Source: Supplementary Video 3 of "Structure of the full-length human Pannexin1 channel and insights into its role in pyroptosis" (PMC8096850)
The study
The authors determine the structure of human Pannexin1 (PANX1), a large-pore ATP efflux channel, and use macrophages derived from the human THP-1 monocytic cell line to test what PANX1 does when these cells meet immune stimuli.

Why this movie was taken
It is one of three control movies (S1-3), with scrambled-shRNA macrophages given E. coli bioparticles; other movies show PANX1 knock-down cells. THP-1 cells were differentiated with PMA for two days. The opsonized bioparticles carry pHrodo red, a dye that brightens in acidic surroundings such as phagosomes. Single panel: grey transmitted-light image with the red channel overlaid, IncuCyte S3, 10x objective. Imaging is described as starting 10 h after phagocytosis, hourly for 3 days, played at 3 frames per second; the printed clock runs from 0d 0h 0m to 2d 23h 30m. No scale bar is visible. Whether R848 was also added is not stated for this movie.

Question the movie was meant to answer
What happens to the shape, number and red signal of control macrophages over about three days after bioparticle uptake?

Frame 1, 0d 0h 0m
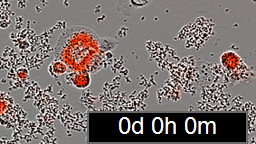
These THP-1 cells, turned into adherent macrophages by PMA, are already loaded with E. coli bioparticles and acidifying them. In macrophages generally, surface receptors bind opsonins and drive actin-based engulfment; the phagosome then fuses with endosomes and lysosomes while V-ATPase pumps in protons, so pHrodo brightens and hydrolases digest the cargo. Here pHrodo is strong inside cell bodies, whereas most of the clumped particles between them stay dim, as expected for cargo left in near-neutral medium.

The largest macrophage is spread, with a thin clear lamella around a thick ring of acidic compartments; the dimmer centre is probably the nucleus, though it could be a less acidic particle mass. Compact round cells touching it, and another farther off beside a particle clump, are also packed with signal. Their rounding could mean weak adhesion, heavy loading or early stress; one frame cannot say. Faint pHrodo in one clump may mark a cell beginning to acidify cargo or hidden beneath it.

Scrambled shRNA should leave PANX1 intact, so these controls can still release ATP through it, a signal that can act on purinergic receptors. The movie asks whether such loaded cells keep their shape, numbers and acidic cargo over three days; PANX1 activity itself is not reported.

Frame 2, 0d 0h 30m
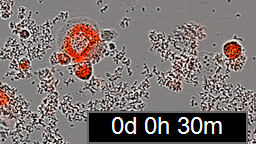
The loaded macrophages keep their phagosomes acidic and hold their shapes over this half hour. pHrodo stays about as strong in the large spread cell, whose lamella and ring of compartments persist, so proton pumping and phagosome membranes are holding.

Once the shared shift of the field is discounted, the isolated particle clump has moved up against the central mass. It is smeared while the particles beside it stay crisp, and its faint pHrodo lies only along one edge, as if the label and the transmitted image caught it at slightly different places. It is therefore probably a loose aggregate drifting in the medium, above the cell layer. A dim macrophage hauling it with actomyosin force is possible but less likely, so its edge signal is weak evidence for hidden cells.

The unlabelled neighbour touching the large macrophage has begun to pull in its pointed tip, and the distant round cell has its trailing labelled particles closer. Such retraction fits ordinary edge remodelling; neither cell shows clear signs of death.

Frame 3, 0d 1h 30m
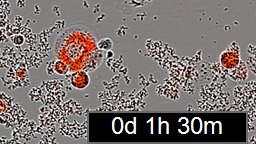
The large macrophage stays spread and holds its cargo acidic. Its outline covers the same ground as at the start, so it is maintaining its adhesion rather than spreading further. The lamella now has a crisp rim around the weakly labelled lobe facing the unlabelled neighbour, so that lobe probably belongs to the same cell and holds younger or less acidified cargo, though an overlapping cell is possible. Its ring of pHrodo stays strong, so proton pumping continues.

The smaller cells round up instead. The unlabelled neighbour has lost its remaining point and become round, and the heavily loaded cell below has a smoother, rounder outline, probably as actomyosin tension outweighs adhesion. Because one carries no visible acidic cargo, heavy loading alone cannot explain rounding; neither shows blebs or lysis.

The smeared clump that had met the central mass is gone, leaving bare substrate, which confirms a loose, drifting aggregate and not cargo taken in by hidden cells. Particles beside the loaded cell have cleared as well, with no matching pHrodo rise in it, so drift explains this better than engulfment.

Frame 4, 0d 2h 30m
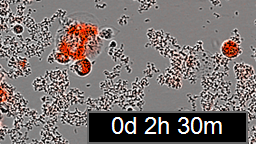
The large macrophage is rearranging its acidic compartments. Its pHrodo ring has broken into patches, with a strong band now crossing the formerly dim centre. Phagosomes or the nucleus have probably shifted along microtubules and actin, since the signal stays strong and the lamella persists. This weakens the reading of that centre as a fixed nucleus. The weakly labelled lobe now has radial streaks, consistent with cargo aligned along a spreading cytoskeleton, but it has brightened little.

The loaded cell below stays round but has become polarised, with pHrodo concentrated on one side. The nucleus may occupy the dim side; local loss of acidity is also possible.

The unlabelled neighbour has extended a thin pointed veil again, so its earlier rounding was reversible and not a commitment to death. The faintly labelled body beside the distant round cell is no longer there, and a similar one now lies on the particle mass at the field's edge. A dim macrophage may have crawled across, but the body was smeared at the start, so a loose labelled clump that drifted and settled is at least as likely. Its brighter companion stayed put and rounded.

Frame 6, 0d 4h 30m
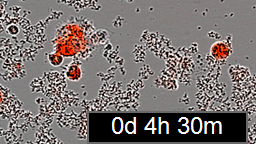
The large macrophage is pulling in its margin while keeping its cargo acidic. Its thin lamella still bordered the cell at 3h 30m but is no longer visible, and pHrodo now fills a more compact body with a coarse, granular rim. Actomyosin contraction probably drew the edge back. The grains could be captured particles, retraction remnants or a blebbing edge; strong pHrodo argues against wholesale loss of acidic compartments, but does not exclude early stress.

A weakly labelled particle mass reached the junction with the unlabelled neighbour by 3h 30m, and grains now extend along this side, perhaps brought by a dim macrophage. The weak lobe has become coarse and less distinct from these grains, so an overlapping cell is now more plausible than before.

The loaded cell below has detached and looks smaller, its pHrodo still lopsided; the companion beside it has rounded up. Loosening adhesion probably explains both. The unlabelled neighbour keeps its thin veil, so retraction is not uniform across the group.

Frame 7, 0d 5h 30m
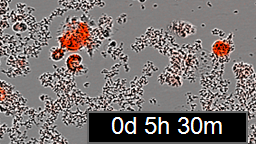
The loaded cell below the large macrophage is moving again. Beyond the shared drift it has shifted toward its big neighbour. Its pHrodo now curves around a dim centre, probably the nucleus, and a labelled, granular projection reaches out on its far side. This may be a new protrusion or a retraction tail. Either way, its rounding at 4h 30m was not irreversible collapse, so I was too quick to stress loosening adhesion.

The large macrophage has become angular, drawn toward the small companion it still touches, which suggests uneven contraction against remaining attachments. Its strong pHrodo argues that proton pumping continues. The unlabelled neighbour's veil is no longer visible, either retracted or hidden by grains.

A faintly labelled, particle-covered body now lies above the central mass, where the substrate was bare an hour ago. It is smeared while the particles below it are crisp, so it is probably a loose aggregate drifting above the cell layer with a little acidified cargo; a detached, dim macrophage inside it cannot be excluded.

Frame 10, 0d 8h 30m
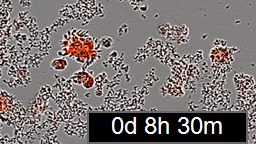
The distant round macrophage is losing its acidic compartments. Its pHrodo falls by about half between 5h 30m and 8h 30m, and its smooth outline gives way to a coarse, granular body. Failing proton pumping, leaky phagosomes or cell death could explain this. The large macrophage has begun to dim too, with about a third less total signal than at 5h 30m. A compact, weakly labelled body in the central mass keeps its level, so a uniform fading of the dye is unlikely. Covering particles could contribute, and lysis is not shown.

The large macrophage has lost most of the grains beside the unlabelled neighbour and now bristles with radial rods, probably bound particles or retraction fibres. The neighbour stands apart with a thin veil, so it is still adherent. The small companion stretched, detached and rounded again, its signal weakening.

The loaded cell below has crawled away with its brighter lobe foremost and a dimmer granular lobe behind, though a strand of bodies now links it to the large cell; its move toward that neighbour did not persist.

The faint body above the central mass vanished, and a similar one is there now, as expected of loose aggregates that drift past.

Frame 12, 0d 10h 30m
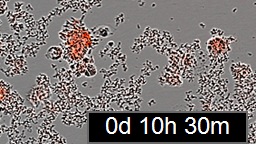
Acidic cargo is now being lost cell by cell in the central cluster. The small companion, already dimming, loses nearly all its pHrodo by 9h 30m and becomes a pale, granular, round body. The loaded cell below follows an hour later, its bright lobe dimming as it meets the large macrophage. That macrophage is losing signal more gradually: its total pHrodo has fallen at each hourly frame since 5h 30m and is now under half its starting value, diffuse and brightest near the unlabelled neighbour.

The abrupt losses in the small cells suggest leaking phagosomes or failed proton pumping, perhaps during cell death, rather than gradual digestion; the large cell's slower fall could reflect compartments failing one after another. The cell bodies remain, so rupture is not shown, and expulsion of cargo is not excluded.

The distant round macrophage holds its remaining pHrodo and looks rounder, so a field-wide fading is unlikely; its earlier decline was not, so far, progressive collapse. The unlabelled neighbour keeps its veil, so it is still adherent. The faint body above the central mass had gone by 9h 30m, again fitting a drifting aggregate.

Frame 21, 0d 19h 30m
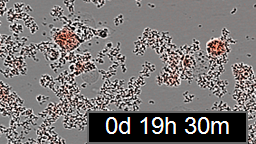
The loaded cell below the large macrophage has now died, probably by lysis. By 11h 30m a smooth, organelle-free membrane balloon bulges from its side. It widens and pales by 13h 30m and then persists, while the granular body beside it stops moving. Such ballooning fits swelling after the plasma membrane becomes permeable, as in pyroptosis or secondary necrosis; no marker here separates them. The cell's pHrodo had faded before the balloon appeared; in pyroptotic mouse macrophages, lysosomal acidity also fails before rupture, by minutes [PMC6294780].

The large macrophage fails more slowly. From 11h 30m it stretches a labelled lobe toward the unlabelled neighbour while its total pHrodo keeps falling, to about a fifth of the start by 15h 30m. By then that lobe has lost its label, and a pale, coarse body remains wedged between the two cells. From 16h 30m it barely moves, and a faint arc beside the pale body may be a second balloon. Death is likely, since pyroptotic macrophages also stop moving as their membranes become permeable [PMC5682879]; the residual signal does not prove living phagosomes.

The distant round macrophage holds its reduced pHrodo, so this collapse is not uniform. The unlabelled neighbour also persists, now largely motionless.

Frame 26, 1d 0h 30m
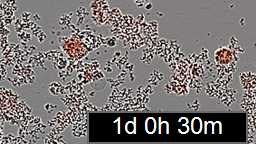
A loose particle mass with faint pHrodo now advances on the stalled central cluster. It enters at 20h 30m and outruns the shared drift, meeting a small loose clump that is no longer separate by 21h 30m. By 23h 30m it has stretched out, leaving a lobe with stronger pHrodo behind, and its front now slows against the particle chain leading to the central mass. Aggregates have come and gone above these cells within an hour before, so currents carrying a floating raft that then lodges is the simplest explanation. Embedded macrophages hauling it by actomyosin traction remain possible, and the stillness of other loose cargo, probably settled on the substrate, does not rule out flow. Its faint pHrodo suggests some cargo is acidified; uptake of the clump is not resolved.

The old cluster is inert: the balloon persists, and the unlabelled neighbour stays put. The large macrophage holds its remaining pHrodo, about a fifth of its starting total, without crawling or reshaping. Such a plateau fits a dead cell with some sealed or still acidic compartments at least as well as an arrested living one. The distant round macrophage also keeps its reduced signal and its shape without moving.

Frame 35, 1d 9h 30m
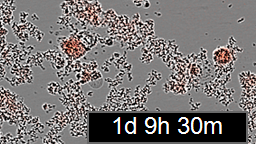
The old cluster stays arrested while the particle mass above it slowly rearranges. The labelled lobe I described as left behind extends away from the front, beyond the shared drift, reaching the loose clumps above the large macrophage. At least one of them is no longer separate by 1d 9h 30m. Embedded cells could be pulling cargo in by actomyosin traction, but a lodged raft relaxing or nudged by weak currents would look similar; loose particles elsewhere hold their arrangement. The lobe keeps its faint pHrodo, but uptake is not resolved.

The large macrophage keeps only about a fifth of its starting pHrodo and the distant round one about half, and neither crawls or reshapes. The signal alone cannot prove that they live, since the lysed cell's body also keeps weak pHrodo.

That cell's balloon has begun to shrink: its clear crescent is about a quarter shallower than when fully swollen. Osmotic swelling has ended and the membrane is now probably losing fluid through leaks, with no sudden burst. No neighbour visibly clears this corpse, perhaps because the nearby cells are immobile.

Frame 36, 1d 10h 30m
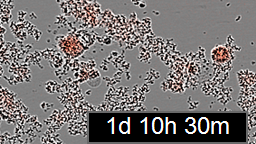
The cluster is almost at rest over this hour. Beyond the shared drift, neither the advancing mass nor its labelled lobe gains ground, and the loose clumps near the large macrophage keep their places. Any embedded cells have paused, or pull too weakly to move the particles; a raft of particles lodged against the chain would rest in the same way. This hour adds no support for hauling, though a pause does not exclude it.

The large macrophage and the distant round one keep their reduced pHrodo, so some cargo probably remains in acidic compartments, and there is no abrupt loss like the small companion's. The distant cell's outline looks slightly smoother, but this is too small to separate rounding from a focus change.

A compact labelled body in the right-hand mass stands out less from its surroundings; rearranged particles may be covering it, and death is not shown. The lysed cell's balloon is little changed, still without visible clearance.

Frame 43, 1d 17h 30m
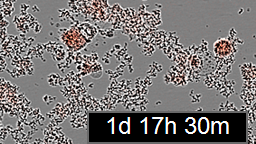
Something is again moving the particle mass, while the individually visible macrophages stay arrested. Beyond the shared drift, the mass briefly opens a gap from the chain leading to the right-hand mass at 1d 12h 30m, closes it by 1d 15h 30m and then presses slightly farther that way. Its labelled lobe shifts in the same direction, so the lobe no longer spreads away from the front. Fluid flow nudging a loosely attached raft back and forth could produce this; embedded cells pulling with actomyosin are also possible, since the loose clumps below keep their arrangement.

The compact labelled body in the right-hand mass stands out clearly again without having moved, so its apparent fading at 1d 10h 30m was not lasting loss of acidic cargo. The large macrophage and the distant round one hold their reduced pHrodo, consistent with some cargo still in acidic compartments, though this does not establish viability. The lysed cell's balloon keeps shrinking, its clear crescent now little more than half its full depth, and no neighbour engulfs it; the dead membrane is probably leaking slowly.

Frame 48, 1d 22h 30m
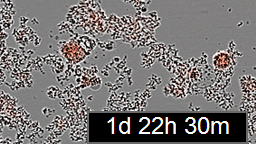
Whatever drives the particle mass has now turned it, while every individually visible macrophage stays arrested. Beyond the shared drift, the front swings away from the central cluster, meeting a loose clump by 1d 19h 30m that lay mostly out of view before. Its broad junction with the chain to the right-hand mass narrows to a slight contact, so the earlier push that way has partly reversed. The labelled lobe hardly moves, as if anchored. Fluid flow turning a raft tethered at the lobe would produce this pivot; embedded macrophages pulling with actomyosin at the front could do the same, and the stillness of small, settled clumps nearby does not decide between them. Uptake of the new clump is not resolved.

The large macrophage and the distant round one keep their reduced pHrodo, so some acidic compartments probably remain sealed. The lysed cell's body persists while its balloon continues to shrink, the clear crescent down to about half its full depth, again without visible engulfment.

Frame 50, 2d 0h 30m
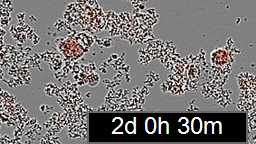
The cluster is almost at rest again, and the particle mass has stopped turning. Beyond the shared drift, its front, labelled lobe and slight contact with the chain to the right-hand mass all hold their places. If embedded macrophages drove the pivot, they have paused or no longer pull hard enough to move the load; a flow-driven aggregate that has settled against its tethers would look the same, so this interval does not separate the two.

The large macrophage and the distant round one still keep their reduced pHrodo without crawling or spreading. Some of their cargo probably remains in sealed acidic compartments, but with no motility to go with it, the signal cannot show that they are alive. The compact labelled body in the right-hand mass has a somewhat clearer round outline, though a small focus change could explain this. The lysed cell's body remains in place and its balloon is still drawing in, now a shallow crescent, with no visible engulfment by a neighbour.

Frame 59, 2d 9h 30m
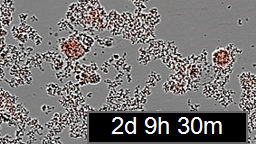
The lysed cell's membrane balloon finishes its slow collapse. Its clear crescent has been getting shallower since early on the second day; a small part is still visible at 2d 1h 30m, narrows by 2d 3h 30m and is almost gone by 2d 5h 30m, about 42 hours after the balloon appeared. A thin rim is left around the granular body, which keeps weak pHrodo. Such gradual shrinkage fits a dead membrane losing its contents through leaks rather than tearing suddenly, although granules spreading into the clear space could also hide it. No neighbour visibly moves in, so engulfment is unlikely.

The particle tuft on the distant round macrophage folds closer to the cell by 2d 3h 30m and stays there. Weak cortical traction could do this, as could a passive swing of a loosely tethered clump, so it is only a slight hint of life. This cell and the large macrophage keep their reduced pHrodo without crawling, and the particle mass remains at rest, with no sign of hauling by embedded cells.

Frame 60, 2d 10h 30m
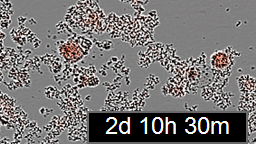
The cluster is at rest this hour: no cell crawls, spreads, rounds up or lyses. Beyond the shared drift, the loose clumps, the chain to the right-hand mass and the once-mobile particle mass all keep their arrangement, so any embedded macrophages are not pulling hard enough to move their load.

The large macrophage and the distant round one keep their remaining pHrodo and their outlines, and the latter's particle tuft stays folded in. The signal is far below its level of the first hours, about a sixth of the starting total in the large cell, but it is no longer falling quickly, so a residue of cargo probably remains in sealed acidic compartments. Retained acidity without movement fits arrested but living cells, but it could also outlast active proton pumping for a while, so viability stays open.

The lysed cell's granular body keeps weak pHrodo, and its balloon does not refill, consistent with permanent loss of the membrane's contents. No neighbour visibly engulfs the remains.

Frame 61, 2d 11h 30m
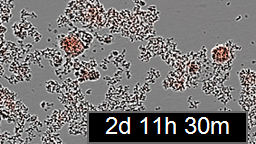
The cluster stays at rest for another hour. Once the whole-field drift is discounted, the large macrophage, the distant round one, the lysed cell's remains and the surrounding particle chains all keep their relative places, and even the thin, open strings of loose particles keep their layout. Living macrophages that were still probing or hauling nearby would be expected to disturb such delicate strings, so any traction here is now very weak or absent.

The large macrophage and the distant round one keep their reduced pHrodo, as does, more weakly still, the compact body in the right-hand mass. Some cargo probably remains in acidic, sealed compartments, with no new abrupt loss like the small companion's. The outlines of the distant cell and the compact body look slightly crisper, but a small focus change would explain that. Long arrest with residual acidity still does not distinguish quiescent living cells from dead ones that have not fully leaked.

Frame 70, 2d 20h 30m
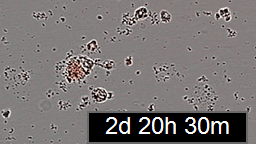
Something outside the cells, probably a flow of medium or handling of the plate, swept this field between 2d 11h 30m and 2d 12h 30m. Almost every loose particle chain vanished within that hour, faster and more uniformly than phagocytosis or hauling could manage, and the field itself jumped, so this is not clearance by macrophages.

The sweep works as an adhesion test. The large macrophage stays attached with the pale, coarse body that has been pressed against it since the first day, and once loose debris clears, a thin strand joins them to a small round body lying just where the unlabelled neighbour was, so that neighbour has probably survived the flow too. The large cell keeps patchy pHrodo, so some cargo is still acidic, though attachment does not prove life. The distant round macrophage is gone, so its long stillness was not firm anchorage; its disappearance does not show when, or if, it died.

Thin granular patches remain. The largest lies about where a flat, granular area had lain between the right-hand mass and the distant macrophage, so it is probably an older flattened corpse or footprint now exposed. Round bodies come and go until about 2d 15h 30m, then mostly hold place, fitting resettling rather than crawling. The lysed cell's remains can no longer be identified securely.

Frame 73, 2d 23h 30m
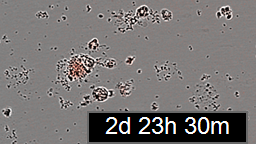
Loose bodies are still drifting and settling around an arrested macrophage. A granular body with faint pHrodo appears beside the large round body below it between 2d 22h 30m and 2d 23h 30m, with no approach seen. It is probably a detached cell or corpse carrying a little acidified cargo, so the resettling I said had mostly ended after 2d 15h 30m continues. The round body's small bud swings away and back, fitting a loose tether better than membrane blebbing.

The large macrophage, the pale body pressed against it and the unlabelled neighbour on its thin strand stay attached without crawling or spreading. The large cell keeps patchy pHrodo, so some cargo probably remains acidic. Nearby, a small labelled body changes its outline and turns its projection, which could be weak protrusion or passive rotation.

Among the upper round bodies, granular patches join by 2d 21h 30m and widen by the end; settling particles or a spreading hidden cell could explain this. The movie therefore ends with acidic cargo retained in some bodies, but survival unproven. Because the sweep removed cells, the final number cannot be read as a death count.

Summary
Opsonized bioparticles are normally engulfed and their phagosomes acidified by V-ATPase, brightening pHrodo. These macrophages start already loaded, so the movie shows aftermath rather than first uptake. At first they remodel: the large macrophage stays spread until 3h 30m and retracts by 4h 30m, while its unlabelled neighbour rounds reversibly and loaded cells shift. Acid signal then falls cell by cell: by half in the distant round macrophage by 8h 30m, almost fully in the small companion by 9h 30m and in the loaded cell below by 10h 30m, and steadily in the large macrophage to about a fifth of its starting total by 15h 30m. The loaded cell bulges a membrane balloon from 11h 30m, probably lysis; the balloon later shrinks slowly and is almost gone by 2d 5h 30m. From 16h 30m the large macrophage barely moves and has probably died. Loose particle masses drift and turn until about 1d 22h 30m, probably in currents, possibly pulled by hidden macrophages. Between 2d 11h 30m and 2d 12h 30m a flow of medium or plate handling sweeps away most loose particles and some cells. The large macrophage stays attached, its neighbour tethered by a strand, retaining patchy pHrodo at the end.

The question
Partly answered. Shape: macrophages go from spread or smoothly round (0d 0h 0m) to retracted, granular and immobile within the first day, with one probable lysis (11h 30m–13h 30m). Signal: pHrodo drops markedly but unevenly, mostly between 5h 30m and 15h 30m; by 2d 11h 30m the large macrophage holds about 15% of its starting total and the distant round one just over a third. Number: not answered, because particles hide cells and the late sweep removes some. The two sister control movies show the same early loss of signal and arrest, which fits the study's description of these macrophages as dying. In one PANX1 knock-down movie the large macrophage stays bright, mobile and increasingly vacuolated throughout, so dye fading alone is an unlikely cause of the loss. Without a viability dye, this movie alone proves neither death of every cell nor PANX1's contribution.

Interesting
1. The loaded cell's pHrodo faded about an hour before its balloon appeared. Phagosome leakage or pump failure may precede plasma-membrane rupture, as lysosome decay does by minutes in pyroptotic mouse macrophages [PMC6294780]. Moderately sure of the order in this one cell, unsure of cause. Test with a pH-insensitive cargo label, galectin-3 reporter and SYTOX, imaged every few minutes, with and without gasdermin D.

2. Neighbouring macrophages lost acidity at different speeds: small ones abruptly, the large one over about ten hours, after which it stopped moving yet kept a residue for days. Corpses with some sealed compartments are the likelier explanation; arrested living cells are possible. Test with calcein-AM and SYTOX, then add bafilomycin: loss of signal would show that acidity was actively maintained.

3. The balloon shrank gradually over more than a day without bursting or being engulfed. A leaky but intact dead membrane may slowly lose its contents. Sure of the shrinkage, unsure of the cause. Test with membrane and cytosolic labels and size-graded dextrans added after lysis.

